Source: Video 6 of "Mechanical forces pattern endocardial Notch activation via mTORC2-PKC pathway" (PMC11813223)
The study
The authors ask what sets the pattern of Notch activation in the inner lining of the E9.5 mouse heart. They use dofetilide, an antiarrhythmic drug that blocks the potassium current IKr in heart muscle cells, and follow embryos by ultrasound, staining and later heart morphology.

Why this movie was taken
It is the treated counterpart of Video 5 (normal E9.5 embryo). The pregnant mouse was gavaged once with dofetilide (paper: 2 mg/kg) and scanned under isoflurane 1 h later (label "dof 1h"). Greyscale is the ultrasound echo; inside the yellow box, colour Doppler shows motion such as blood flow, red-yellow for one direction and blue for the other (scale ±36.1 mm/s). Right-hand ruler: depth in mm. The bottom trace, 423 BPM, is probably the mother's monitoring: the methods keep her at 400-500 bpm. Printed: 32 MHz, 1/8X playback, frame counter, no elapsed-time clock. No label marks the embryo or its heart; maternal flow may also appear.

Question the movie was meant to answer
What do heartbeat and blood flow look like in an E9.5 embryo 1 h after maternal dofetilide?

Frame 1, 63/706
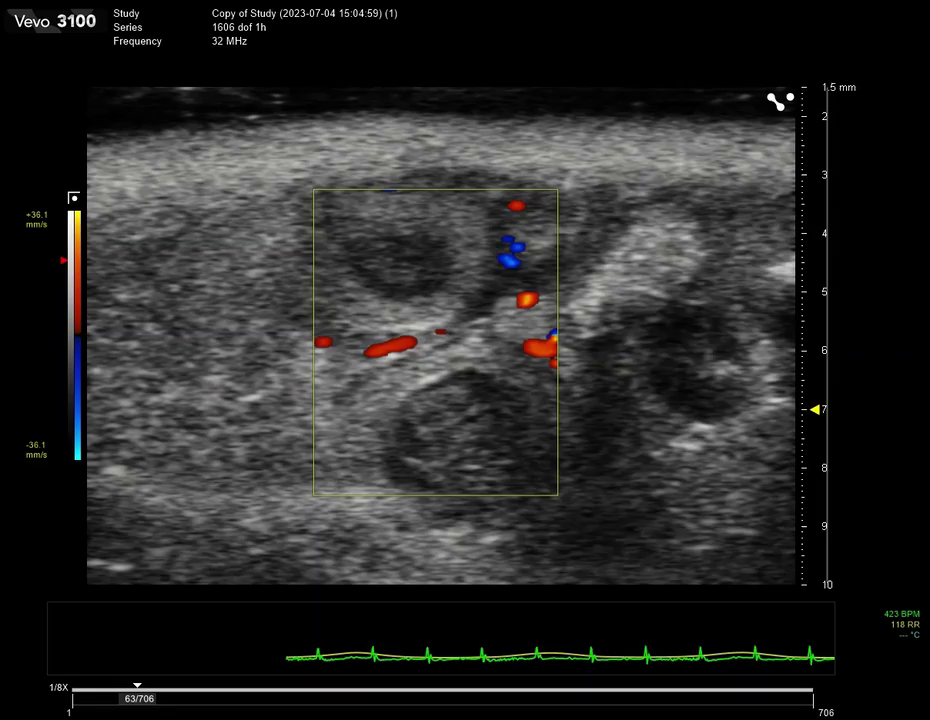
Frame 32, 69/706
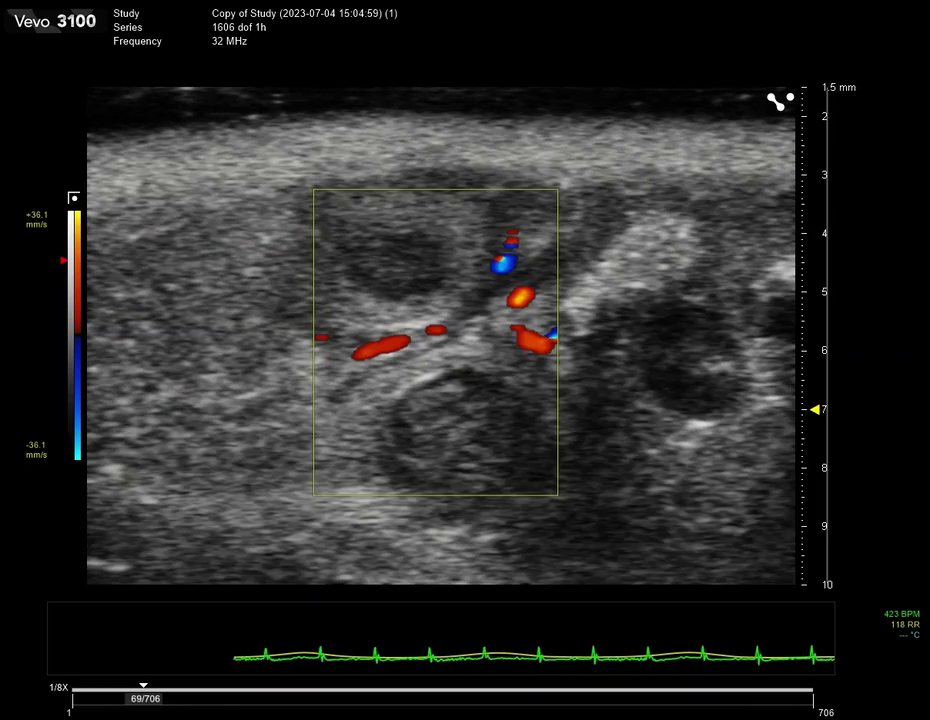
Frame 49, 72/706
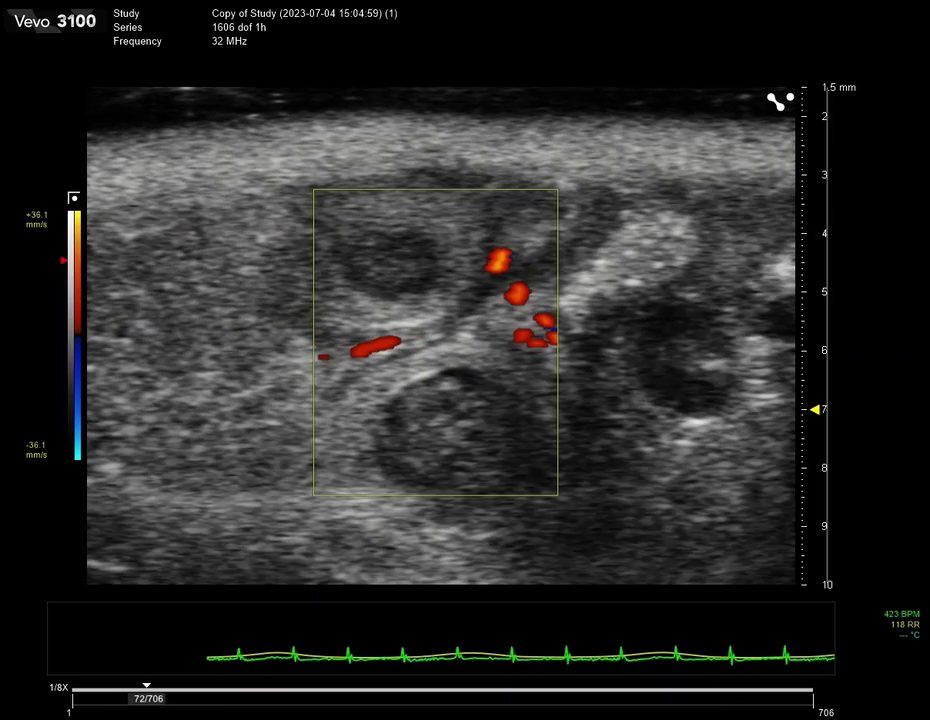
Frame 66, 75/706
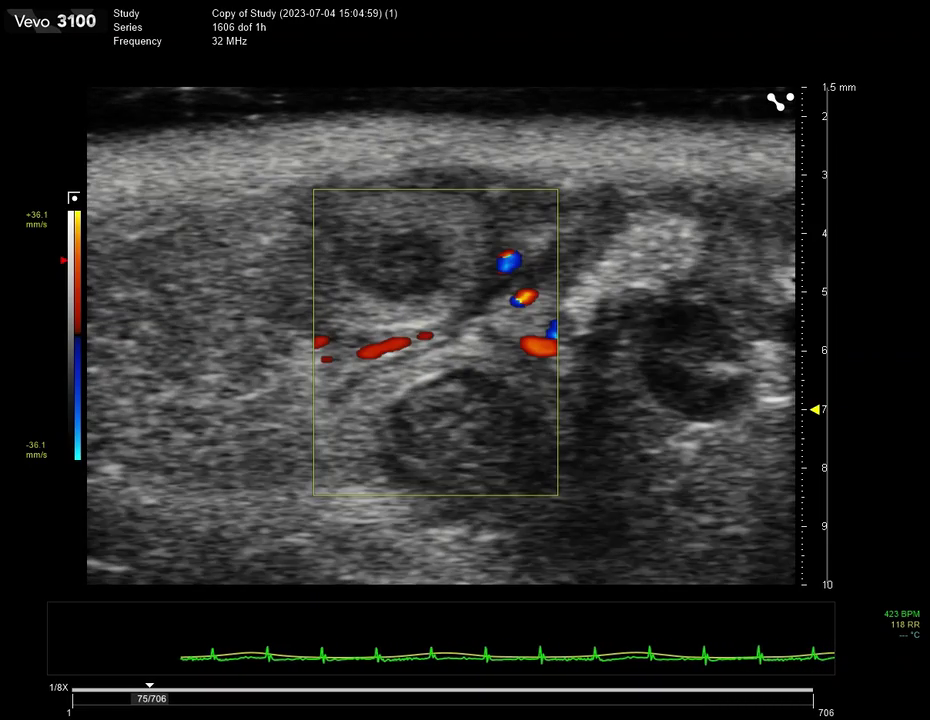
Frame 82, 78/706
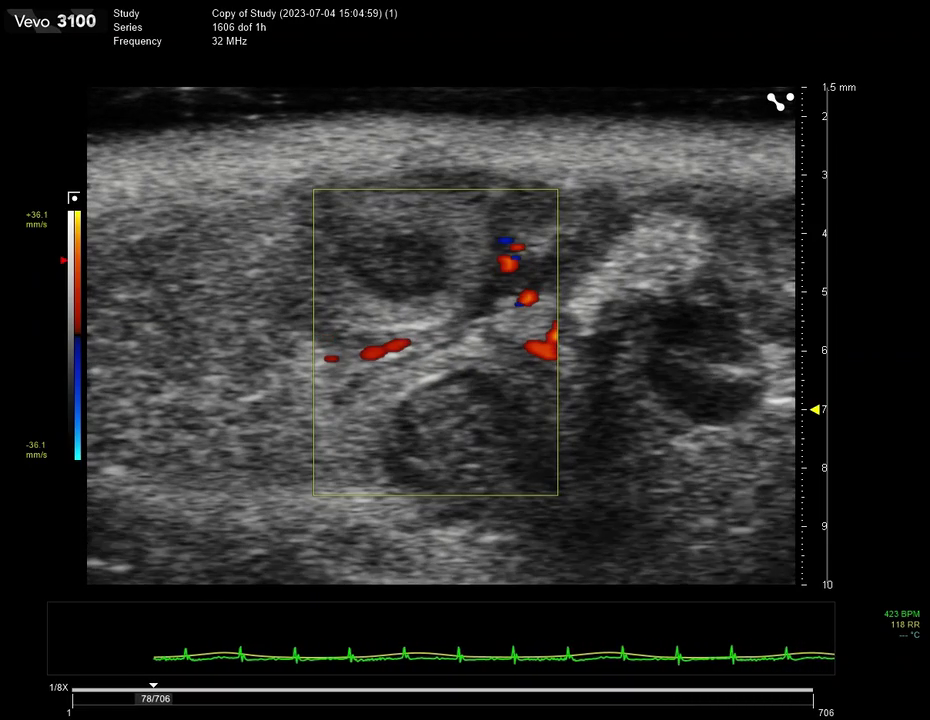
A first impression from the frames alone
Both sampled conceptuses are silent for about 1.7 s while nearby maternal vessels keep pulsing. Seen: in every sheet the Doppler signals lie in vessels beside or between the conceptuses. None recurs inside either conceptus, and no wall beat is visible, over about 12 maternal beats. Known: IKr block slows or stops embryonic rodent hearts but largely spares the adult mouse heart. Inference: my notes put the untreated Video 5 cycle near 0.77 s, so about two embryonic beats may be missing in two neighbours at once. That fits drug-induced arrest or very weak beating. A plane missing both hearts, or flow too slow for the wall filter, would look identical. Vessels pulsing a few millimetres away show that the Doppler was sensitive enough for arterial flow, but not for slow embryonic flow.

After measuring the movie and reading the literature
No blood flow signal inside dofetilide-exposed mouse conceptuses
One hour after the mother received dofetilide, neither of two scanned conceptuses shows a blood-flow signal for about 1.7 seconds while the mother's vessels keep flowing; the paper already reports this embryonic heart arrest, and the clip alone does not prove that either heart was in view.

At E9.5 the mouse embryonic heart is thought to depend on IKr far more than the adult heart does, so maternal dofetilide can stop the embryo's circulation while sparing the mother's (the rat basis is). The first reader saw such a pattern: two conceptuses without flow beside active vessels.

The limits come first. No heart can be identified in this clip, so the decisive test cannot be run. The greyscale wall-motion test fails on a heart known to beat, so 'no wall beat' is untested. Drug cause is also untested here: these embryos have no pre-dose scan.

The missing flow signal is real. The clip holds 75 distinct images over about 1.7 s, twelve maternal beats. Inside tight outlines, 2 of 2 conceptuses have no colour in 75 of 75 images at a low threshold, including the 1.3 s before the plane slides. Neighbouring vessels are coloured in 75, 75 and 69 of 75 images. Only one of the three pulses with the maternal heart; the wedge vessel follows maternal breathing at about 2 Hz, though imperfectly, and the third is nearly steady.

The same measure finds flow where it should: 35 of 42 images in the normal embryo of Video 5, 40 of 45 in the beating littermate of Video 7, and only 2 of 45 in the troponin-knockout littermate. Stray colour specks are about as frequent as in the controls, so sensitivity is not grossly lower near the surface.

Several measurements go against a firm reading. No colour appears below 5.65 mm, yet the lower conceptus is centred near 6.9 mm, and the controls' embryonic flow lay at 2.5-4.8 mm. The upper oval shows no clear embryo. The section changes in roughly the last ten images. A 25-bpm heart would be silent in about 30% of such windows, so arrest and severe slowing look alike.

The paper settles most of this with better data: flow stops from 1 to 3 h and recovers by 5 h, with rates near zero in 15 embryos at 1 h, one near 25 bpm. Video 6 is cited as its illustration. No other figure I opened adds dofetilide ultrasound. The nearest independent paper opened, PMC5835481, reports embryo-specific slowing and arrhythmia in rat.

My conclusion: a correct observation in two conceptuses of one clip, an interpretation that is probably right but owes that mainly to the paper's figure, and nothing new beyond a caution about what this short excerpt can prove.

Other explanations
Rivals can hold together with true arrest, so these do not sum to 100%.
1. Plane missed at least one heart (about 40%). For: no heart landmark in either section; the upper oval may be tangential; plane slides late. Against: showing a treated embryo was the movie's purpose; control embryonic flow fills much of the cut embryo.
2. Too little sensitivity at the lower conceptus (about 25%). For: no colour below 5.65 mm here; control embryos were at 2.5-4.8 mm. Against: maternal colour reaches 6.5 and 7.0 mm in the controls at the same printed scale, though gain is not printed. Does not apply to the upper conceptus (about 3.9 mm), level with working vessels.
3. Severe bradycardia between beats (about 10-15% per embryo). For: one of 15 embryos near 25 bpm at 1 h, more at 3 h; rats show slowing rather than arrest. Against: most 1-h points sit at zero.
4. Slow flow below the wall filter: cannot be excluded.
5. Conceptus already dead or resorbing: untested; group recovery at 5 h argues against it.

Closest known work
PMC11813223 (source, opened): same drug, dose, stage and claim; Video 6 is its illustration. Nothing is left as new except the caution that the video itself shows no identified heart.
PMC5835481 (opened), nearest independent paper: rats gavaged with 2.5 mg/kg dofetilide on GD11-14; embryonic rate about 40% lower for up to 8 h with arrhythmia, no effect on adult heart rate. It cites Ritchie 2015 (rat ultrasound, about 60% lower on GD11), not found by search and not opened. Same: embryo-selective effect. Different: rat, slowing rather than near-complete arrest.
PMC3229565 (abstract only): E9.5 mouse embryonic heart rate under adenosine antagonists; different drug.

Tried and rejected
Greyscale wall-motion spectrum: rejected, fails on the known beat of Video 7's beating embryo.
Colour in the upper rectangle in the last four images: the slit vessel drifting in.
Wedge vessel at 2 Hz as a 120-bpm embryonic heart: not favoured; it matches 118 breaths/min and lies outside both outlined conceptuses, but its correlation with the breathing trace is only moderate (r = 0.46) and its signed signal does not correlate (r = 0.02) and has further power at 4 and 7 Hz, so its source is not proven.
Rest of the 706-image loop: not in the file. The third conceptus at the right lies outside the Doppler box, so flow there is unknown.

